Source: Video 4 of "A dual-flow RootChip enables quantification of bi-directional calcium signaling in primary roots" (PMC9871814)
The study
The authors grow Arabidopsis thaliana primary roots in a two-way flow chip that can deliver solution from either the root tip end or the differentiation zone (shoot) end. They apply salt (NaCl) or polyethylene glycol (PEG, a drought-like osmotic stress) and film cytosolic calcium.

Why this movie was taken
It is the condition with 20% PEG in half-strength MS/MES medium supplied through both tip-end inlets (C and D), so both sides of the root are treated. One 9-day-old root expresses the calcium sensor G-CaMP3 (green, brighter when calcium rises). Single-panel widefield epifluorescence, 5x lens; the root lies horizontally with its tip at the right. The printed clock runs from 0 to 2 min 58.7 s; 95 frames, so about 1.9 s apart on average. The exact moment PEG reaches the root is not marked. The printed scale bar is 200 µm (the caption says 290 µm). No treatment label appears in the frames; the identification rests on the file number and caption.

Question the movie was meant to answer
Does calcium signal change in the root during PEG exposure from the tip end, and if so where, when, and does any change spread?

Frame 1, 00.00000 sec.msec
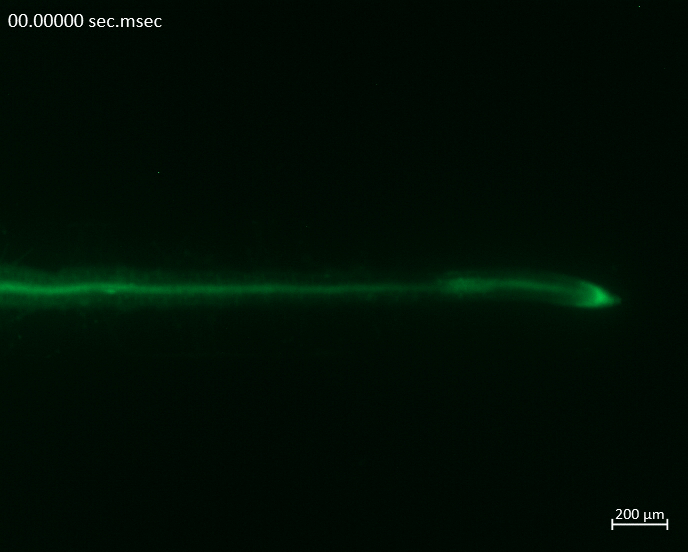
This Arabidopsis primary root is a graded series of tissues: a cap and meristem at the tip, an elongation zone where vacuoles swell and drive growth, and a differentiation zone with root hairs around a central stele of vascular tissue. Growing cells depend on turgor, so they must keep drawing in water from the medium. PEG lowers the water potential outside, pulling water out of cells and reducing turgor. In other work, hyperosmotic stress activates calcium-permeable channels such as OSCA1 and OSCA1.2 (PMC6265326), probably through changed forces in the membrane, letting calcium enter a cytosol normally held near 100 nM (PMC7503278); pumps and exchangers then remove it. Such a rise can stay local or be relayed from cell to cell. With PEG entering from the tip end on both flanks, the tip is expected to meet it first.

At clock zero the root shows an uneven starting pattern. G-CaMP3 signal is strongest just behind the dim, tapering end of the cap and along the stele, weaker in the outer layers of the older root, and lowest about 700 µm behind the tip. This need not map calcium: small, cytoplasm-rich cells and dense vascular tissue hold more sensor per area than vacuolated cells, and widefield light sums the root's depth. One frame cannot show whether PEG has arrived, so I treat this as a provisional baseline.

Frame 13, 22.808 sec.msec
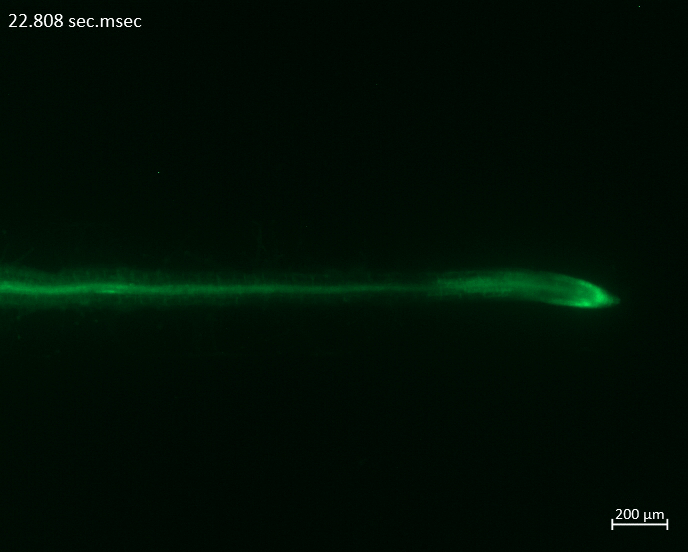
Surface cells along the terminal 500 µm or so of the root are probably raising their cytosolic calcium, as expected if PEG has begun drawing water from them and opening calcium-permeable channels. G-CaMP3 signal starts to climb at about 9-11 s in the flanks of the apex, the outer meristem and the outer layers of the early elongation zone, nearly together. The inner tissue of the apex and meristem follows at about 15 s. By 23 s the apical flanks and outer meristem have roughly doubled, while the apical interior is up by about half and the early elongation zone by slightly less. That gradient, strongest at the apex and the surface, suits a stimulus arriving from the medium at the tip end and working inward.

The climb takes many seconds, which suits a gradually strengthening osmotic stimulus or many cells responding slightly out of step. The near-simultaneous start does not look like a discrete wave leaving the tip, and the older root stays within about 5% of its starting level. Refocusing or sensor concentration would not readily produce a doubling confined to the outer layers of one end.

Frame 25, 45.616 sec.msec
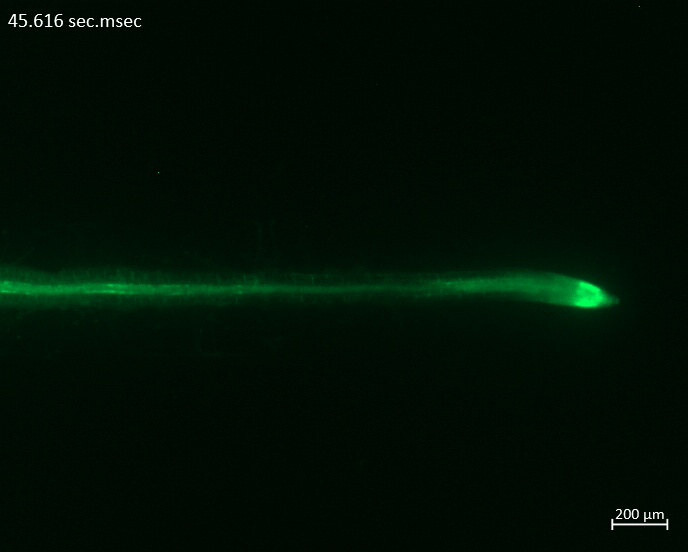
Cells at the root apex are continuing the calcium rise they began with the outer meristem and now carry it furthest, while the early elongation zone eases back. G-CaMP3 signal in the apical flanks climbs to about three times its start by 40-44 s, and the interior fills in behind them, reaching about 2.6 times. By about 38 s this forms a bright block roughly 90 µm long with a sharp rear edge about 145 µm behind the visible tip. It probably includes inner root cap and the youngest meristem, though widefield light cannot assign cell layers. Flanks-first filling suits PEG acting from the surface, followed by deeper water loss or cell-to-cell relay. The brightest spots reach the display limit, so the true peak is higher.

The meristem behind the edge is not silent: its outer layers peak at about 2.5 times their start between 36 and 42 s and its centre doubles. The edge therefore divides a stronger from a weaker response. Outer cells of the early elongation zone peaked near 26 s and are already falling, probably because pumps and exchangers outpace entry there. Deeper in, the central strand about 650-700 µm behind the tip brightens by about half. The older stele gains 15-20% and begins to resolve into parallel strands, too little to separate from refocusing.

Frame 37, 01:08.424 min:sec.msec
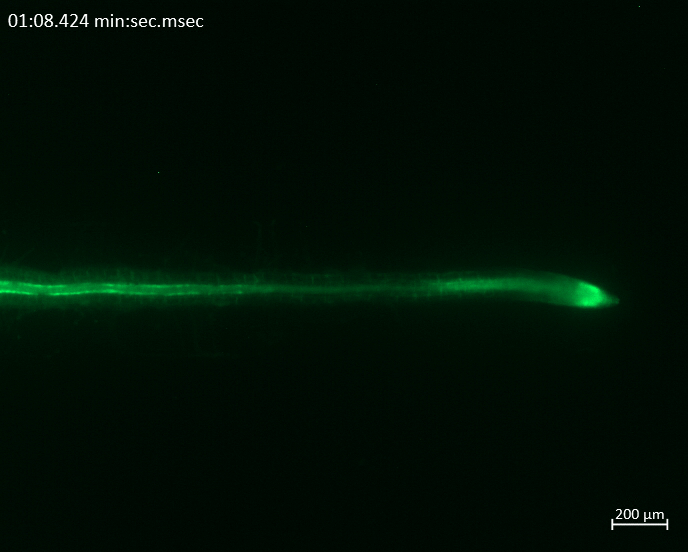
Cells at the root apex are now past their calcium peak and probably restoring low cytosolic calcium, as pumps and exchangers outpace entry. G-CaMP3 signal there crests between about 40 and 50 s and falls from about 53 s. The flanks, which rose first, lose nearly 40% of their gain by 1:08, while the interior loses about a quarter, so surface cells are also first to recover. The rear edge stays in place.

Behind the apex, outer and inner tissues part ways. The outer meristem keeps dimming, but the central strand through the elongation zone, roughly 500-700 µm behind the tip, climbs to 1.7-1.9 times its start. It stands out partly because its neighbours fade, but mainly because its own signal grows, so inner vascular or surrounding cells are probably beginning a later calcium rise. The stele of the older root also brightens, up by a third to a half, and resolves into paired strands over a longer stretch. The dim tissue between stele and tip region shows no passing front. The strands also sharpen, so refocusing may add to their peak brightness.

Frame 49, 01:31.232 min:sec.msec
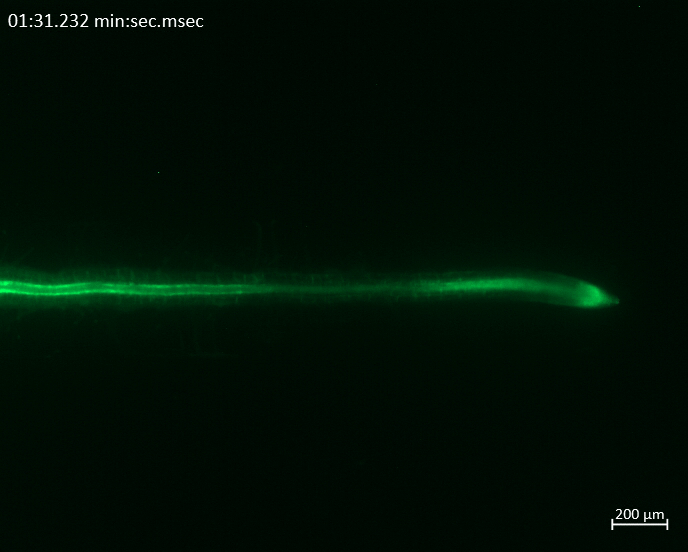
Two calcium responses now run in opposite directions: cells at the apex keep bringing their cytosolic calcium down, while cells of the central strand behind it probably raise theirs. At the apex, the flanks have lost about four fifths of their G-CaMP3 gain by 91 s and the interior about 70%, so surface cells recover sooner than inner ones. The block's rear part fades and its edge softens, leaving the brightest signal toward the cap as a crescent, which resembles the starting pattern. Gradual clearance by pumps and exchangers explains this fall, more than 30 s long, without calcium being passed on.

The central strand reaches about twice its start in the proximal meristem and early elongation zone, and about 2.4 times farther shootward, while the outer layers around it change little. This inner rise comes over half a minute after the surface one, as deeper water loss, inward relay or a signal along the vascular tissue might produce. In the older root, the paired stele strands brighten a little more without a moving front, and the dim stretch ahead of them stays near its starting level. The stele gain remains unproven against refocusing.

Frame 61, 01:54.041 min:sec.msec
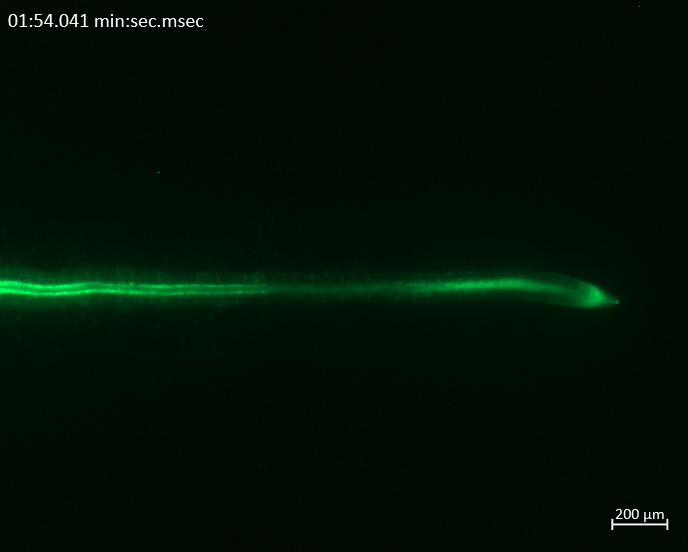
Cells of the central strand through the proximal meristem and elongation zone now carry the strongest change in the tip region, while the apex nears the end of its transient. G-CaMP3 signal in the strand reaches 2.2 times its start about 300-600 µm behind the tip and 2.8 times farther shootward. Its bright shootward end creeps about 50 µm toward the older root, roughly 2 µm/s. That could be slow relay along vascular tissue or neighbouring cells responding progressively later. At the apex, signal settles within about 10-20% of its start, and the outermost distal rim falls slightly below it. Pumps and exchangers probably outpace entry there although PEG presumably remains outside, so channels may adapt or close as cells settle at lower turgor.

The older stele continues its slow rise and has doubled near the shoot, without a front. Its paired strands barely change shape or sharpness, and the surrounding glow rises with them. Light summed across the whole root width also grows, which refocusing alone should not do. This favours a gradual vascular calcium rise, perhaps from local water loss or a pressure change in the vasculature.

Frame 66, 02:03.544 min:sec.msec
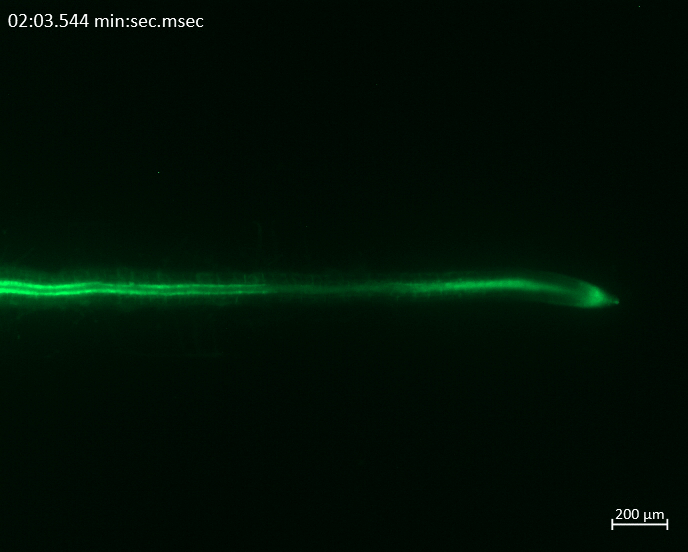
Cells at the root apex are still lowering their cytosolic calcium slightly, and their flanks are almost back to where they began. G-CaMP3 signal falls in both flanks and interior over these ten seconds, to within about 5% and 15% of the starting level. What remains is a small core toward the cap, with the bright region's rear edge now about 45 µm nearer the tip than at the peak. Continued PEG does not keep the apical response at its height, as expected if channels adapt or export strengthens.

The central strand reaches a crest about 500-550 µm behind the tip, while cells farther shootward are still rising, to three times their start. Entry and export are therefore probably coming into balance first in the strand's middle and later at its shootward end. In the older root, the paired stele strands hold about twice their starting signal with little further gain. No front crosses the dim stretch between them and the tip region.

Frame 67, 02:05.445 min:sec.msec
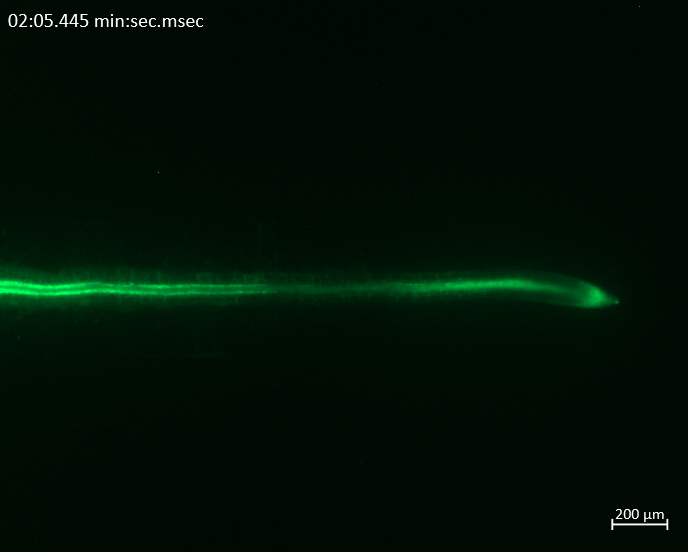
Cells across the root hold their cytosolic calcium nearly steady over these two seconds. G-CaMP3 signal lifts by about 2-3% in the apex, central strand, older stele and the dim stretch between them alike. A uniform step like this comes from the illumination, not from all tissues responding at once, so I read no new response in it. The earlier apical rise took over ten seconds to double the surface signal, so a slow change would be hard to see over such a short interval.

The regional differences persist: the apex is near its starting level, the central strand of the elongation zone is two to three times above its start, and the older stele is about twice above. The strands keep the same course and spacing, and the dim stretch between stele and tip region shows no front.

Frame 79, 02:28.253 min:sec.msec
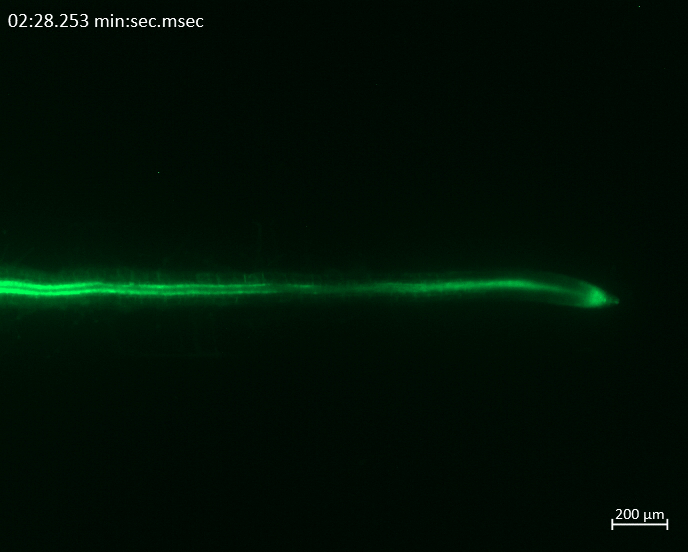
Vascular cells ahead of the bright stele are probably now raising their cytosolic calcium too, so the older root's response is reaching into the dim stretch. G-CaMP3 signal appears there by about 2:11 as a thin continuation of the strands, extends roughly 150-200 µm tipward by the printed bar, then strengthens in place to about half above its start. From the tip side, the central strand continues its slow shootward creep of about 2 µm/s, so the gap narrows from both ends. The strand's crest has also passed to cells nearer the older root, which peak around 2:22, while its middle is declining. A slow relay or progressively later local responses would both give this order. Refocusing could contribute to the thin new segment.

At the apex, the flanks return fully to their starting level and the interior stays flat. Only a small core at the distal end, probably columella cells, begins to brighten, by about 15%. This weak renewal stays inside the cap and does not involve the meristem just behind.

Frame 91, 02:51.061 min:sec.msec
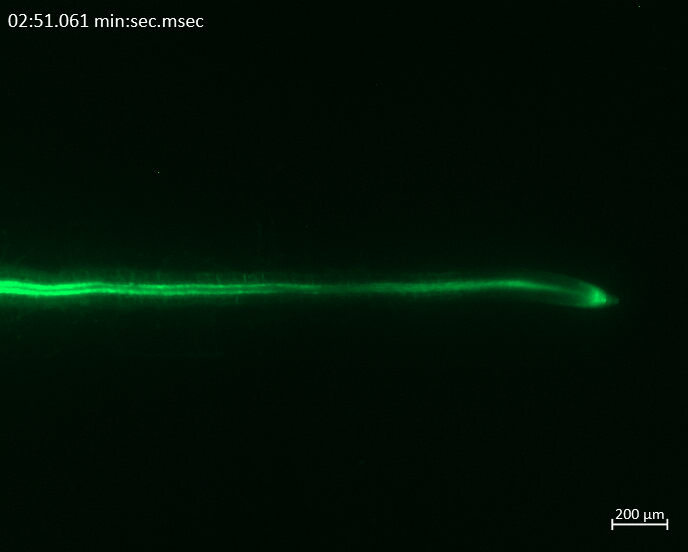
Vascular cells on both sides of the dim stretch are probably still raising their cytosolic calcium, so the gap between stele and tip region keeps filling slowly. G-CaMP3 signal in the new stele segment strengthens to about 1.75 times its start, with its tipward end at the same place, perhaps a boundary set by tissue maturity. The central strand on the tip side continues to creep shootward by about 40 µm, and the tissue left between rises from about 14% to 24% above its start. No sharp front crosses it. Behind the creeping end, the strand is past its peak: it declines through the proximal meristem and elongation zone, so export there is probably overtaking entry.

At the apex, the small distal core keeps brightening until about 2:45 and then levels off, with fine cell-sized spots along its outer edge, while the flanks and interior stay at their earlier level. Cap cells facing the medium are probably making this weak late response. Signal near the shoot end of the stele gains only slightly, but parts of it now reach the display limit.

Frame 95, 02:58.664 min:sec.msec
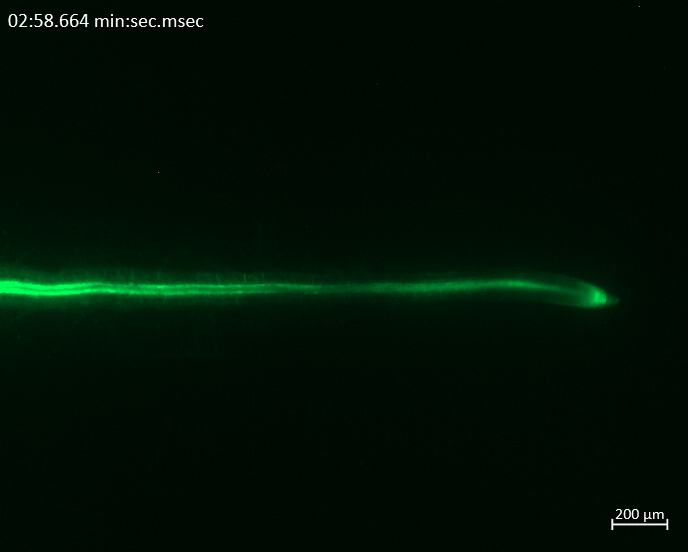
Cells across the root change only slightly over these last seconds. At the apex, the small distal core holds its renewed G-CaMP3 signal while the flanks stay at their starting level. The central strand in the elongation zone keeps easing, and the new stele segment and the dim gap ahead of it gain a few percent more without a front.

Over the whole movie, surface cells of the apex, meristem and early elongation zone answer first and together, from about 10 s. The apex then makes the strongest short transient and recovers. The central strand behind it follows with a larger-than-doubling rise that crests near 2 min and later farther shootward, while the older stele climbs steadily. That sequence fits outer cells meeting water loss first and inner tissues following, with only slow spread of a few µm/s along the strand, not a fast tip-to-shoot wave. The apical rise is the firmest evidence; the strand and stele also gain light summed across the root's width, so refocusing alone is unlikely to explain them. A companion root given control medium from the same inlets shows no such rises, which supports PEG as the cause, but its arrival is unmarked, so the delay stays unproven.

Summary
Root cells rely on water uptake for turgor. PEG draws water out, and in other work this kind of stress activates calcium-permeable channels (PMC6265326), after which pumps and exchangers restore low cytosolic calcium. In this root, G-CaMP3 signal rose first in surface cells of the apex, meristem and early elongation zone, nearly together from about 9-11 s, with inner tissue following at about 15 s. The apex went highest: its flanks reached about three times their start by 40-44 s and its interior about 2.6 times near 50 s. From about 53 s the apex faded, flanks ahead of interior, and its flanks were back at their starting level by about 2:20. A small distal core, probably columella, brightened weakly from about 2:05.

As the surface faded, the central strand through the proximal meristem and elongation zone rose from about 50 s. It reached two to three times its start, cresting near 1:57 about 500 µm behind the tip and later on either side. The older stele climbed steadily, with modest change by 46 s, clear paired strands by 1:08 and more than double the signal near the shoot by the end. A further stele segment joined from about 2:11. Surface water loss followed by later inner responses fits this sequence best.

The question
Yes: G-CaMP3 signal changes, and the apical flanks, outer meristem and outer early elongation zone start together. The apex makes the clearest transient, strong at 45.6 s and 1:08 and mostly gone by 1:54. The central strand and older stele change later and more slowly. A companion root given control medium through the same inlets stays within about 5% of its start except for dimming at its extreme edge, and another root given PEG along one side from the tip end shows the same apex-then-strand order. These support PEG as the cause, though each is a single root.

Spread is limited and slow. The apex fills from flanks to interior. The strand's crest shifts shootward by roughly 250 µm in about 50 s, near 5 µm/s, and its bright end creeps at about 2 µm/s; the other PEG-treated root gives about 4 µm/s. Slow relay and progressively later local responses both fit. The dim gap ahead of the older stele narrows from both sides and rises about 30% late, but no sharp front crosses it. A faint wave, or one faster than the 1.9 s interval, could be missed, and without a marked PEG arrival the delay stays open.

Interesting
1. The apical rise is bounded by a sharp rear edge from about 38 s, although the meristem behind also responds, more weakly. As the apex recovers, the edge shifts about 45 µm tipward. Cells there may differ in channels, wall stiffness or symplastic connection. I am fairly sure of the edge, but not of its cause. Confocal imaging with cell-layer markers, comparing wild type with *osca1* mutants, would test this.

2. Outer cells rise and fall before inner ones, and the central strand peaks over a minute after the surface. Slow inward water loss, calcium relay or a vascular signal could set this delay. In roots given external ATP, an apical calcium rise is also followed by a partly independent one farther back (PMC10286661). I am confident of the order here. A fluorescent tracer in the PEG and a ratiometric sensor would separate delivery from relay.

3. The older stele brightens as two strands, most strongly toward the shoot, and recruits a tipward segment late. Pressure change in the vasculature could trigger calcium entry in pericycle or phloem-pole cells. Light summed across the root's width rises about 70-90% and anatomical landmarks along the root shift by little more than a micrometre, so refocusing or gross shrinkage alone is unlikely; the cell type is a guess. Z-stacks with a calcium-insensitive reference and vascular markers would test it.

